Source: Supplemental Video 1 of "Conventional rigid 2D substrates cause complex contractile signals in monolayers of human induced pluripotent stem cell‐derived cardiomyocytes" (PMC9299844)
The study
The authors film human induced pluripotent stem cell-derived cardiomyocytes on rigid glass or plastic, on a soft collagen-peptide hydrogel, or after detachment, and measure how movement during each beat varies in space and time.

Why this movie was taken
It accompanies the description of contraction in a monolayer on tissue culture plastic, a rigid surface coated with fibronectin. Bright-field video was recorded at 100 frames per second and analysed with the MUSCLEMOTION algorithm, which measures movement as changes in pixel intensity. The file has no legend; its single false-colour panel appears to be this motion output, dark for little change and yellow-white for large change, not a fluorescent marker. Whether each frame is compared with a resting frame or with a neighbouring frame is not stated. The related figure uses fields of about 300 × 300 µm, but the scale, cell line (Cor.4U or iCell2) and playback timing of this file are not given. No clock or scale bar is visible.

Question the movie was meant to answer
How does movement during a beat compare between different parts of the field, and from one beat to the next?

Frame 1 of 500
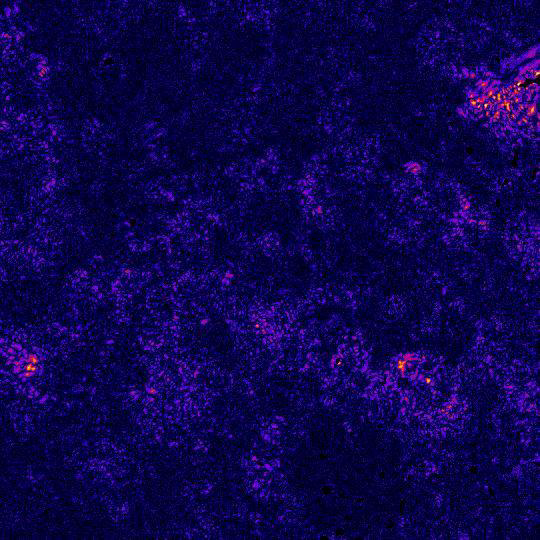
This is a sheet of human stem cell-derived cardiomyocytes, held to rigid plastic by integrins gripping the fibronectin coat. In such cells generally, an action potential opens L-type calcium channels, and calcium entry, amplified by release from the sarcoplasmic reticulum, binds troponin and lets myosin pull on actin. Gap junctions pass the excitation between neighbours, so a sheet can be activated almost together, and calcium removal then lets it relax. Because plastic barely yields, a cell can shorten only if its neighbours or loose attachments give way, so movement need not match force. The experiment asks where the sheet moves during a beat, and whether the same places move in every beat.

At this moment most of the monolayer is moving little: the motion signal is low and grainy, with weak patches that may each span one or several cells. A few sites move more, notably a large patch at the border of the field and small foci in the lower half. These cells could be starting a contraction, finishing relaxation or moving locally between beats; one frame cannot decide, particularly with the reference frame unknown. High-contrast structures also exaggerate small displacements, so the strongest sites are not necessarily the strongest contractors.

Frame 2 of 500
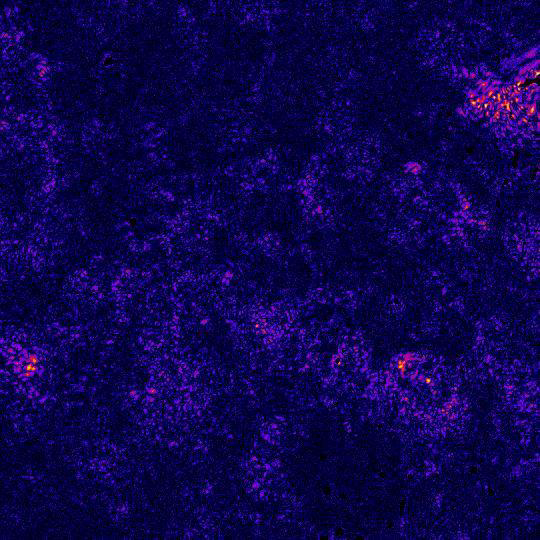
The monolayer did not visibly change its mechanical state over this single step: no contraction spreads through the sheet, and the quiet cells stay quiet. The same border patch and the same few foci in the lower half still carry the strongest motion signal, at nearly the same strength and with almost the same fine texture, while the differences elsewhere are no larger than grain.

That persistence makes random noise an unlikely source of those sites. If each frame is compared with a fixed resting frame, these cells are probably sitting slightly away from their reference position, through incomplete relaxation or slow drift; if neighbouring frames are compared, they would have to be moving steadily. The nearly unchanged texture leans toward the first reading but does not settle it. If one movie frame is one camera frame, only 10 ms has passed, a small part of a typical beat in such cells, so slow early or late movement also remains possible.

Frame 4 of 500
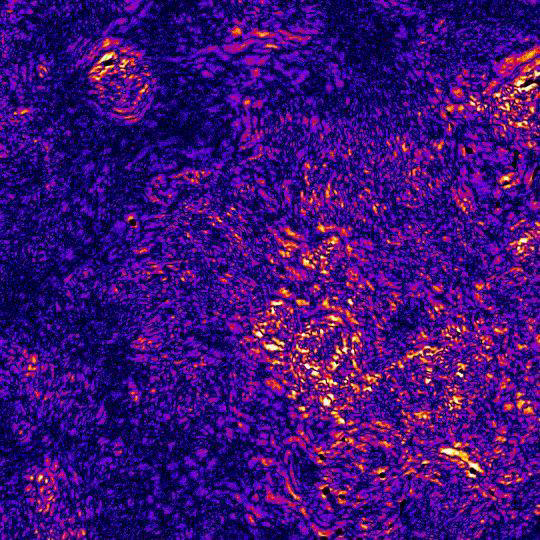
The monolayer has begun a beat: cells across almost the whole field are now moving, most probably because an action potential has passed through their gap junctions and calcium has switched on actin-myosin pulling. The onset is abrupt. One frame earlier, only faint movement had appeared at the lower edge, along an elongated structure nearby and in streaks near the top; the broad surge came in the final step. At conduction speeds typical of such sheets, excitation would cross about 300 µm in a few milliseconds, so near-simultaneous recruitment is expected, and these frames cannot trace a wave.

Movement is very uneven, strongest from the centre through the lower right and weaker along much of the left. A rounded structure at upper left shows curved bands, as if shifted as a unit, perhaps pulled by its neighbours. Most early foci no longer stand out, so pre-beat signal did not predict where movement would be greatest. Uneven force, attachment or optical contrast could each explain the pattern.

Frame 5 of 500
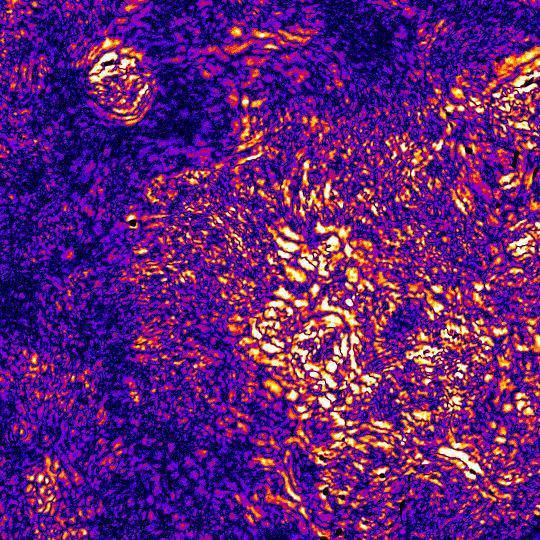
The sheet is still building its contraction: the cells that began moving in the previous step now move more, probably because calcium is still rising and more myosin heads are engaging actin. The signal grows mostly where it had already appeared, especially in the central and lower-right cells, and thin streaks there widen into broad patches. That widening fits structures travelling farther from a resting reference, though faster motion between neighbouring frames could look similar. The strongest sites are now near the top of the display scale, so further increases there may be hidden.

Much of the left side brightens only slightly. Because it does not catch up as the centre surges, a brief conduction delay seems a less likely explanation than firmer attachment, balanced pulling between neighbours, weaker force or lower optical contrast. The rounded structure at upper left moves more strongly while cells beside it stay quiet, so movement differs sharply over short distances.

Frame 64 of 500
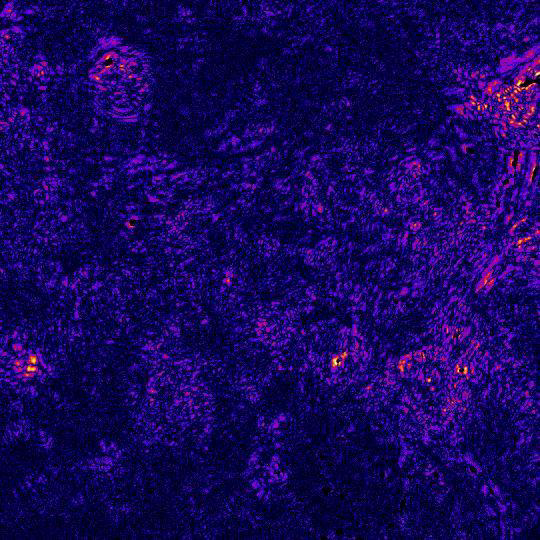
The monolayer completed its contraction and has almost fully relaxed, probably as SERCA and sodium-calcium exchange lowered calcium, myosin let go and stretched attachments recoiled. Movement rose within a few frames, stayed high through about frame 35, then faded by frame 54; only slow settling followed. That long plateau, with the rounded structure almost unchanged through it, favours displacement from a resting reference over frame-to-frame motion.

The plateau was not uniform. Central cells peaked near frame 9, lost about half their signal by 20 or 21 while lower central cells moved strongly, then regained much of it by 27 before the strongest movement passed to the right. The returning pattern resembles the first one slid slightly toward the upper right, as expected if these cells swung through their resting position to its opposite side. Later their streaks turned by almost a right angle, so they probably came back by a different path. Excitation in comparable sheets travels at about 0.2 m/s [PMC7511828], far too fast to explain this, so unequal pulling between cells and attachments is likelier.

The upper- and mid-left cells began to move within a frame or two of the rest but rose slowly, approaching full signal only after frame 20. Gradual mechanical recruitment fits better than late excitation. The lower left quieted first and the right border last, and a border patch and lower foci again stand out.

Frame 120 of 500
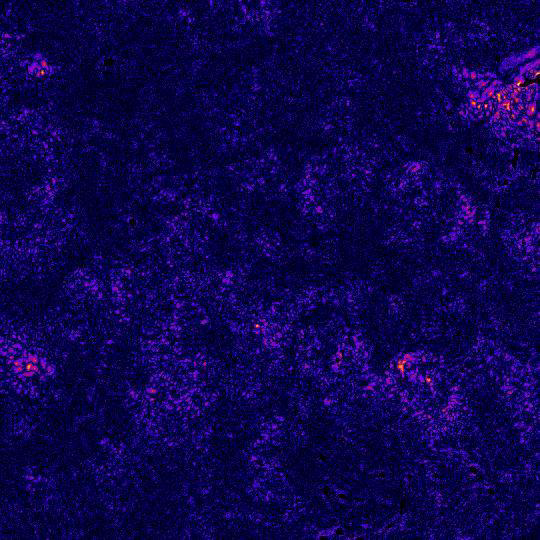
The monolayer finishes relaxing and then rests, probably with calcium low, few myosin heads attached and stretched contacts nearly back to resting length. Most of the remaining recoil is over by about frame 83 to 92: the elongated streaks along the right border fade, and the rounded structure at upper left settles until it is almost indistinguishable from its neighbours. The sheet then barely changes until about frame 111.

The signal that persists is granular and patchy. The border patch and lower foci no longer fade appreciably, which weakens my suggestion that they are still returning from the beat. Lasting local differences from a resting reference fit better, perhaps cell drift or organelles rearranging inside cells.

In the current frame, faint new streaks appear at the lower edge and in the lower right. Weak movement at the lower edge also preceded the first beat, so these cells may be starting the next one, but no broad contraction is visible yet.

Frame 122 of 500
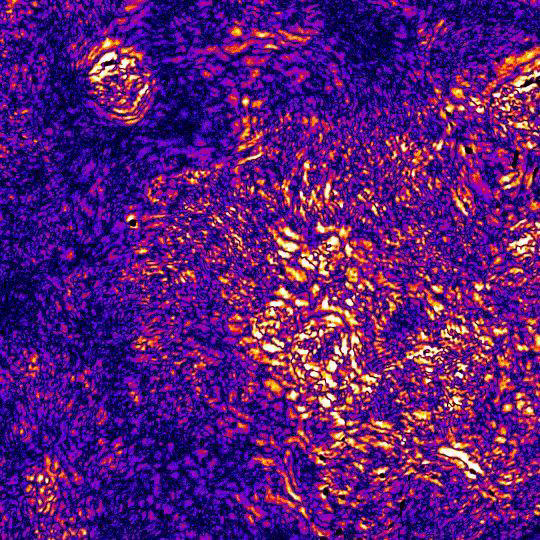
The monolayer has started its second beat, probably because another action potential has passed through the coupled cells and restarted calcium-triggered actin-myosin pulling. The faint movement at the lower edge was indeed its beginning: one frame later nearly the whole field moves, and in the current frame the same sites move more. Onset comes about 117 frames after the first, or roughly 1.2 s (about 51 beats per minute) if each movie frame is one camera frame.

The early movement closely repeats the first beat. Central and lower-right cells again travel most, much of the left lags, and the rounded structure at upper left again shows curved bands beside quieter cells. This recurrence argues against chance variation and points to lasting features of the sheet, such as attachments, cell arrangement, force or optical contrast, without separating them. Most small resting foci are again lost among the moving cells, although the upper-right border patch remains strong.

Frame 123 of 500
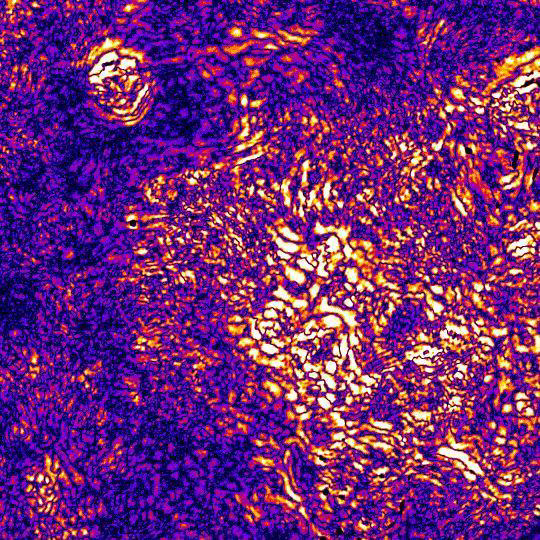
The contraction is still building in this third frame of the second beat, most likely because calcium continues to rise and more myosin heads are pulling on actin. Bright patches in the central and lower-right cells keep their places but widen and merge, as expected if the same structures are being carried farther from rest. Many now reach the top of the display scale, so this map can no longer rank them by movement.

Movement also strengthens in the cells just left of the centre, while those nearer the left border gain little. The division is fairly sharp and matches the first beat at this stage, so the central cells are probably dragging closely coupled neighbours before the pull reaches, or overcomes, the better-anchored cells beyond. Greater force in the centre would look similar.

The thin dark lines between bright patches need not be still cell borders, because brightness differences pass through zero wherever a moving texture matches its reference.

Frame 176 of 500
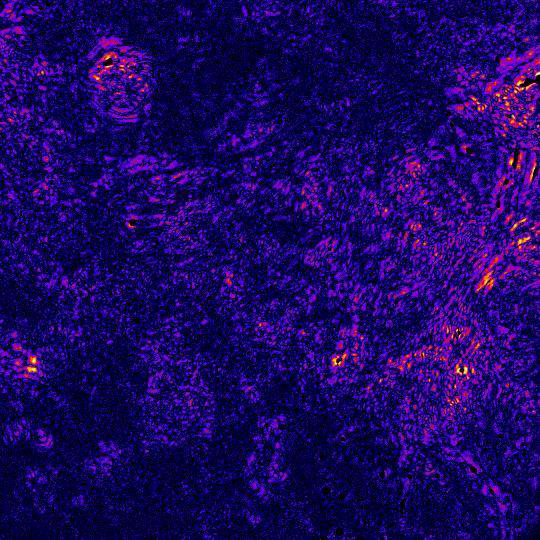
The monolayer has completed its second contraction and almost finished relaxing, probably as SERCA and sodium-calcium exchange lower calcium and stretched contacts recoil. Movement stays high for about 35 frames after onset, then collapses across most of the sheet between about frames 158 and 167, with slower settling afterward. The lower left again quiets early and the right border stays displaced longest.

The central cells again move in two swings. Their signal peaks near frame 126, halves by about 137 while lower central cells move strongly, and returns by about 144; cells right of centre dim more shallowly and later, then brighten until about 153. The second central pattern again matches the first when slid by roughly 1% of the field width toward the upper right, so these cells probably move first one way along an oblique line, then through rest to the other side. The rounded structure and the right border show no such reversal, which fits a tug-of-war between connected cells on rigid plastic; unequal force timing could drive it.

The upper-left cells near the border start with the others but gain slowly, moving strongly by frame 132. That supports gradual mechanical recruitment and argues against firm anchorage simply holding them still.

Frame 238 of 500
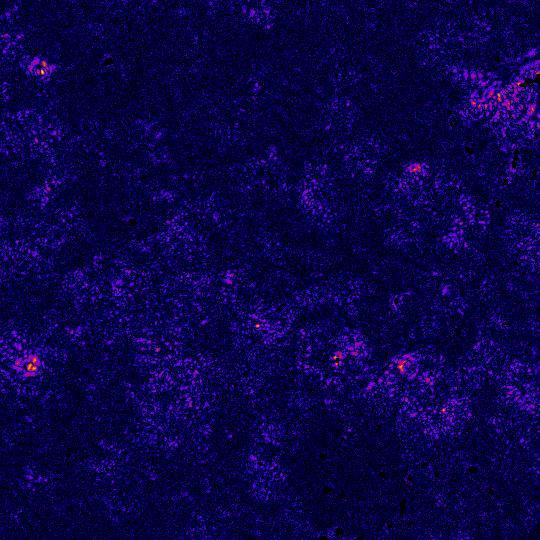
The monolayer finishes its second relaxation and returns to rest, probably with calcium back near its diastolic level and few myosin heads still pulling. Recoil slows as it nears completion: most of the signal across the right-hand cells is gone by about frame 197. The border streaks and the rounded structure at upper left settle by roughly 207 to 217, about as long after onset as in the first beat. Little changes afterward. If the first interval repeated, a third beat would be due about now, but no onset is visible yet.

The structures that moved strongly during contraction are now among the quietest. Their high contrast would reveal even a small leftover shift, so the sheet has probably recoiled elastically, without lasting slip at its attachments. The residual signal lies elsewhere, in granular patches and foci, including one near the upper-left border that stands out more than before. That pattern further supports local drift or organelle movement inside cells over unfinished relaxation.

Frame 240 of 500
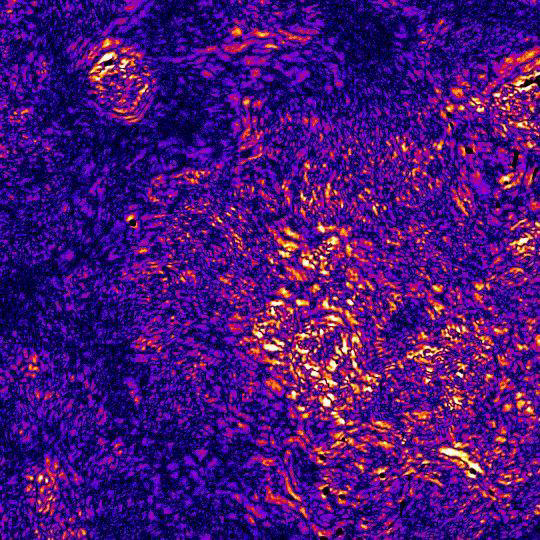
The monolayer starts its third beat almost exactly when predicted, probably because another action potential has spread through the gap junctions and calcium has re-engaged actin and myosin. This onset comes about 118 frames after the second, against roughly 117 before, so the rhythm is regular to within a frame or two. Spontaneous pacemaking by the cells or external pacing could each explain that; the movie does not show which.

In the first moving frame, cells along the lower edge and lower right, the streaks near the top and the rounded structure at upper left all stir together, and one frame later nearly the whole sheet surges. Such distant sites starting together favours fast, near-simultaneous activation, and weakens any idea that the lower edge is where beats originate; its structures may simply reveal small shifts sooner.

The central and lower-right cells again move most while much of the left lags. A third repeat makes this unevenness a stable property of the sheet, though its cause remains unresolved.

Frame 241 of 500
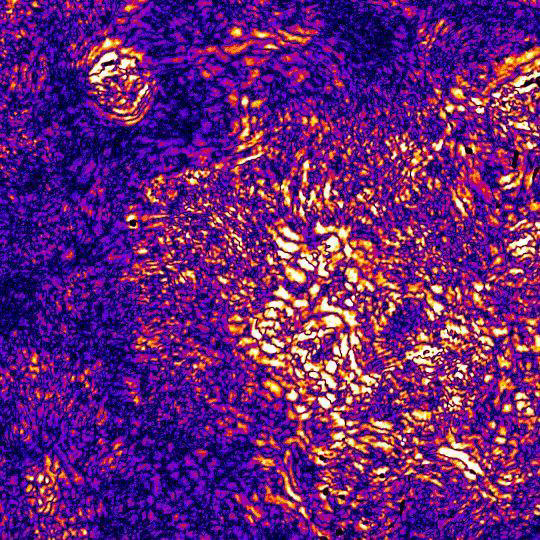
The third contraction is still building, most likely because calcium is still rising and more cross-bridges are pulling. The central and lower-right cells gain most: bright patches there keep their positions but widen and fuse, many reaching the top of the display scale, as in the same early phase of the second beat. Cells just left of the centre join more strongly, while those toward the left border gain little, so the same fairly sharp division returns. Its recurrence suggests that cell coupling and attachment set where the early pull stops, although a local difference in force could also do so.

Right of the centre, a small pocket stays quiet while structures around it brighten strongly. Cells there may be held by opposing pulls from their neighbours or be firmly attached, but a smooth, low-contrast area would also hide movement. Quiet in this map therefore does not mean that these cells are failing to contract.

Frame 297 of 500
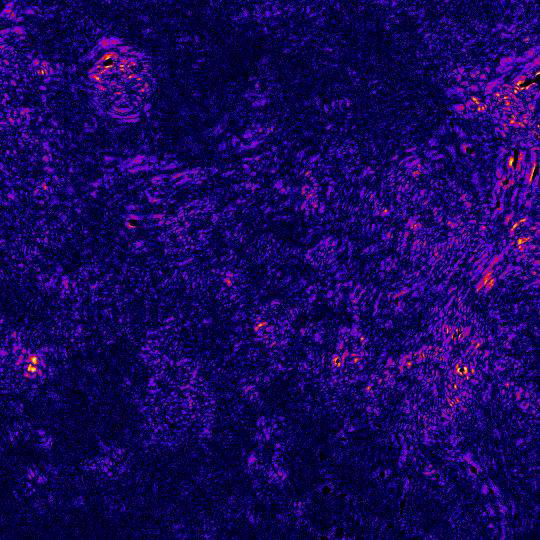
The monolayer completes its third contraction and is almost relaxed again, probably as calcium is cleared, cross-bridges detach and stretched contacts recoil. Movement stays high for about 40 frames after onset, collapses across most of the sheet between about frames 278 and 288, then fades slowly along the right border and in the rounded structure at upper left, with timing close to the second beat.

The upper-left cells again gain slowly, moving strongly by frame 250. The central cells fade from their peak near frame 245 to about half by 257, regain signal by about 264 and hold much of it through 272, as cells to their right reach their strongest movement. The mid-beat dip is therefore not an early relaxation of the centre. Its return, in a pattern again slid toward the upper right, fits central cells swinging through rest as the balance between their own pull and their neighbours' changes. A third repeat makes this shifting balance a regular part of each beat.

The quiet pocket right of centre gains signal by 269 but remains weaker than its surroundings. Firm attachment or low contrast probably contributes, and changing opposed pulls may explain the late gain.

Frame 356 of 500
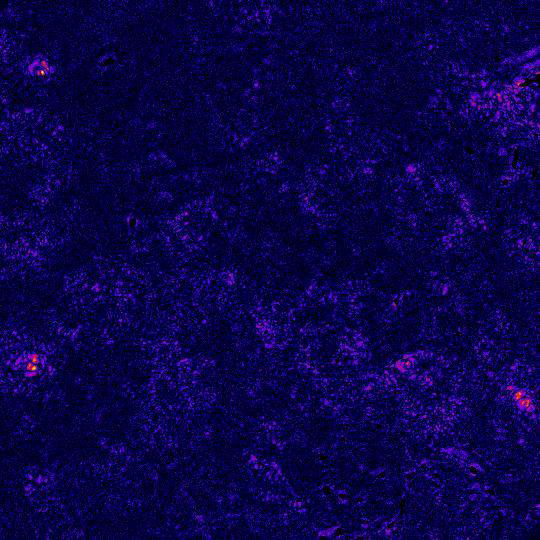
The monolayer finishes its third relaxation, rests, and appears to be starting a fourth beat. The last recoil is slow: most leftover signal in the right-hand cells fades by about frame 317, and the right-border streaks and rounded upper-left structure settle by about 327 to 336, probably as the last stretched contacts return to resting length with calcium already low. The sheet then stays nearly unchanged through 346.

In the current frame, faint streaks return along the lower edge and lower right, about 117 frames after the third beat began to stir. That matches the earlier intervals, so an action potential has probably just arrived, although no broad contraction shows yet.

A focus near the lower right border strengthens while neighbouring cells recoil, and the one at the upper-left border persists. Unfinished relaxation cannot explain growth during recoil, so local cell drift or movement of organelles or debris is more likely, with displacement building up relative to a fixed resting reference.

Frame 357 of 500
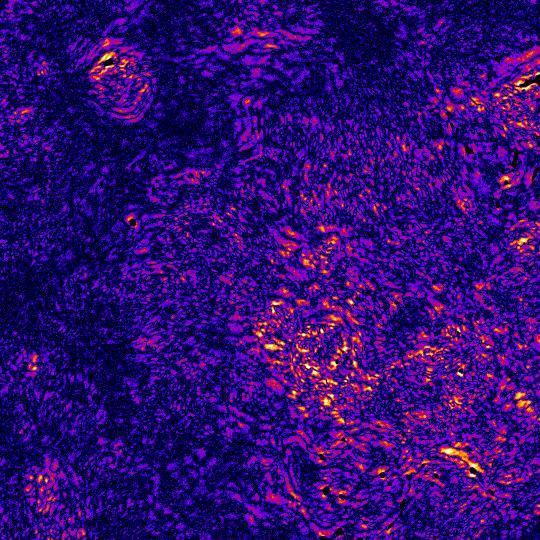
The monolayer has launched its fourth contraction, most likely as the action potential inferred from the faint streaks in the previous frame lets calcium engage actin and myosin. In one step, nearly the whole sheet begins to move. This surge comes about 117 frames after the third, so the rhythm remains regular.

The central and lower-right cells again lead, and movement fades from the centre toward the left border. It picks up again in the lower-left corner, leaving a quieter band between two moving regions. Opposing pulls could cancel there, but firm attachment or low contrast would look similar.

The resting foci differ in how much they take part. The one at the upper-left border keeps almost the same signal and becomes less distinct mainly because cells around it begin to move; the lower-left one changes little, while the lower right-border one brightens with its neighbours. The first two sites have probably barely been displaced yet, as their position among late-moving cells would predict. That fits drifted structures embedded in or resting on the sheet, carried only as far as the cells beneath them move.

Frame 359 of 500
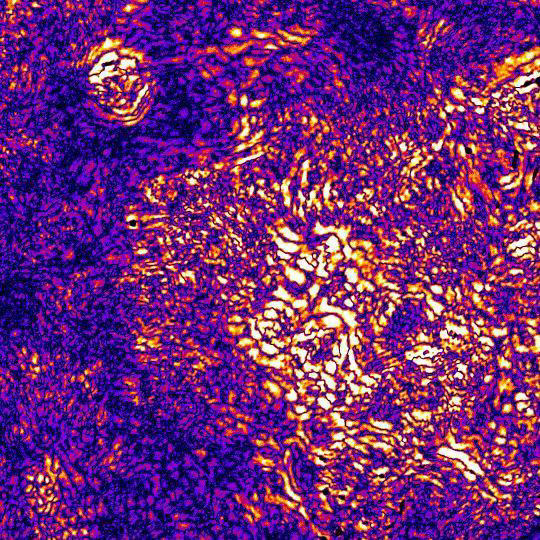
The fourth contraction keeps building, most likely because calcium is still rising and more myosin heads are pulling on actin. Across two steps, signal in the central and lower-right cells widens from spots into merged patches that reach the top of the display scale, so any slowing there would be hidden.

Cells left of centre join more clearly, but their movement stops along an oblique line on their upper side and falls off toward the left border, as in earlier beats. A lasting feature, such as a change in cell alignment, coupling or anchorage, probably sets that limit. The band between the centre and lower-left corner gains some signal but stays comparatively quiet, as does the pocket right of centre.

The rounded structure brightens most on its upper and lower-right margins while cells beside it stay quieter. That would fit a loosely anchored cell or cluster shifting as a unit along the line toward the centre, though uneven optical contrast could mimic it.

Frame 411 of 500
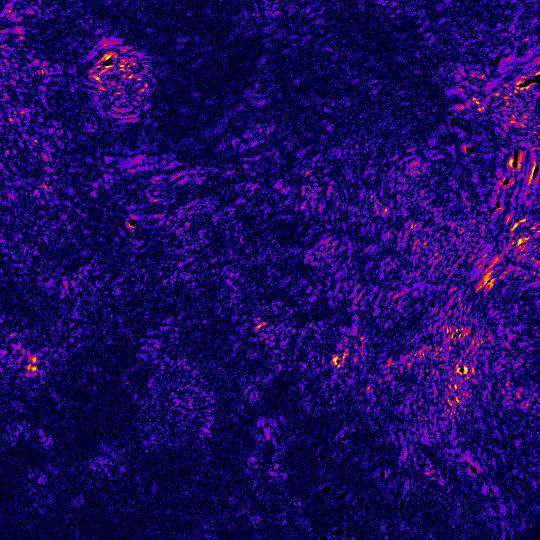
The monolayer completes its fourth contraction and is nearly relaxed, probably because SERCA and sodium-calcium exchange have lowered calcium, myosin is detaching and stretched contacts are recoiling. Movement stays high for about 37 frames after onset, collapses across most of the sheet between about frames 394 and 402, then fades slowly along the right border and in the rounded upper-left structure, as in earlier beats.

The upper-left cells again rise slowly, moving strongly by about frame 368. By 374 the central cells have lost about half of their peak signal while lower central cells move strongly; the centre recovers by about 380, and cells right of centre brighten through 389 as the lower left quiets. This dip and return before general relaxation repeats almost frame for frame, as expected of tissue swung through its resting position and pulled elsewhere, a shifting tug-of-war rather than new excitation.

The quiet pocket right of centre becomes less distinct around 385, as it did late in the third beat, so briefly balanced pulls probably contribute alongside low contrast or firm attachment.

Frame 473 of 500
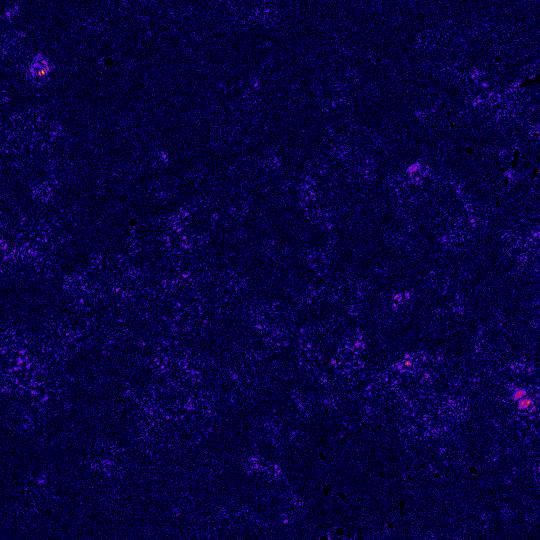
The monolayer finishes its fourth relaxation and returns to rest, probably with calcium near its diastolic level and the last stretched contacts back at resting length. Recoil is quickest at first, with most signal in the right-hand cells gone by about frame 432. The rounded upper-left structure and right-border streaks settle by roughly 442 to 452, about as long after onset as in earlier beats. Little changes afterward. A fifth beat is due about now, but no onset is visible.

The rounded structure and right-border streaks are quiet again, so repeated contraction has left no obvious lasting slip there. The upper-right border patch behaves differently: its resting signal has fallen from rest to rest and is now only about a third of its level before the second beat. The whole resting sheet has dimmed more gently. If the reference is fixed, it was probably taken during this rest or later, and the patch has been creeping toward that position, perhaps as its attachments or cells slowly shift.

The foci do not follow one course. The one near the lower-left border fades, the one near the lower-right border strengthens slightly, and a small one right of centre emerges after most recoil has ended. A shift of the whole sheet or of focus would not readily produce such mixed changes, so local drift or movement of organelles or debris remains likelier.

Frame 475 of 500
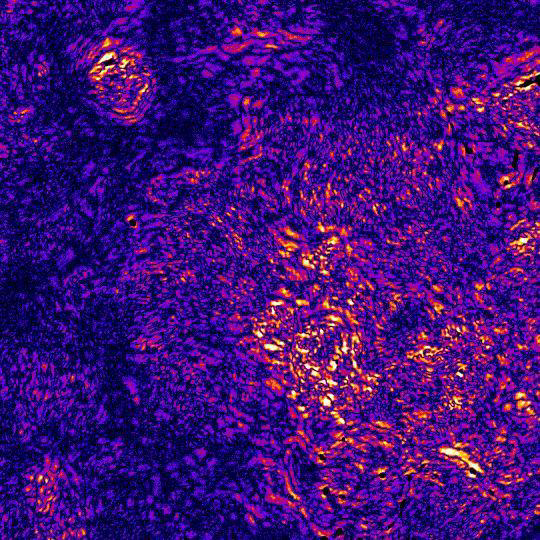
The monolayer has launched its fifth beat, probably because another action potential has crossed its gap junctions and calcium is again letting myosin pull on actin. Movement first stirs faintly at widely separated sites: the rounded upper-left structure, the top and right-border streaks, the centre, the lower right and the lower-left corner. One frame later nearly the whole sheet surges. That again fits excitation too fast to trace here. The surge comes about 118 frames after the fourth, so the rhythm has held across five beats.

The central and lower-right cells lead again, the lower-left corner moves, and a quieter band separates them, so the early pattern is a lasting property of the sheet.

The upper-left border focus keeps nearly the same signal through both the stirring and the surge, and is merely masked as its surroundings begin to move, as in the fourth beat. It lies among cells that gain movement slowly, so it has probably hardly been carried yet. The lower-right border focus instead brightens with its fast-moving neighbours. Small drifted structures therefore seem to follow the part of the sheet they sit in or on.

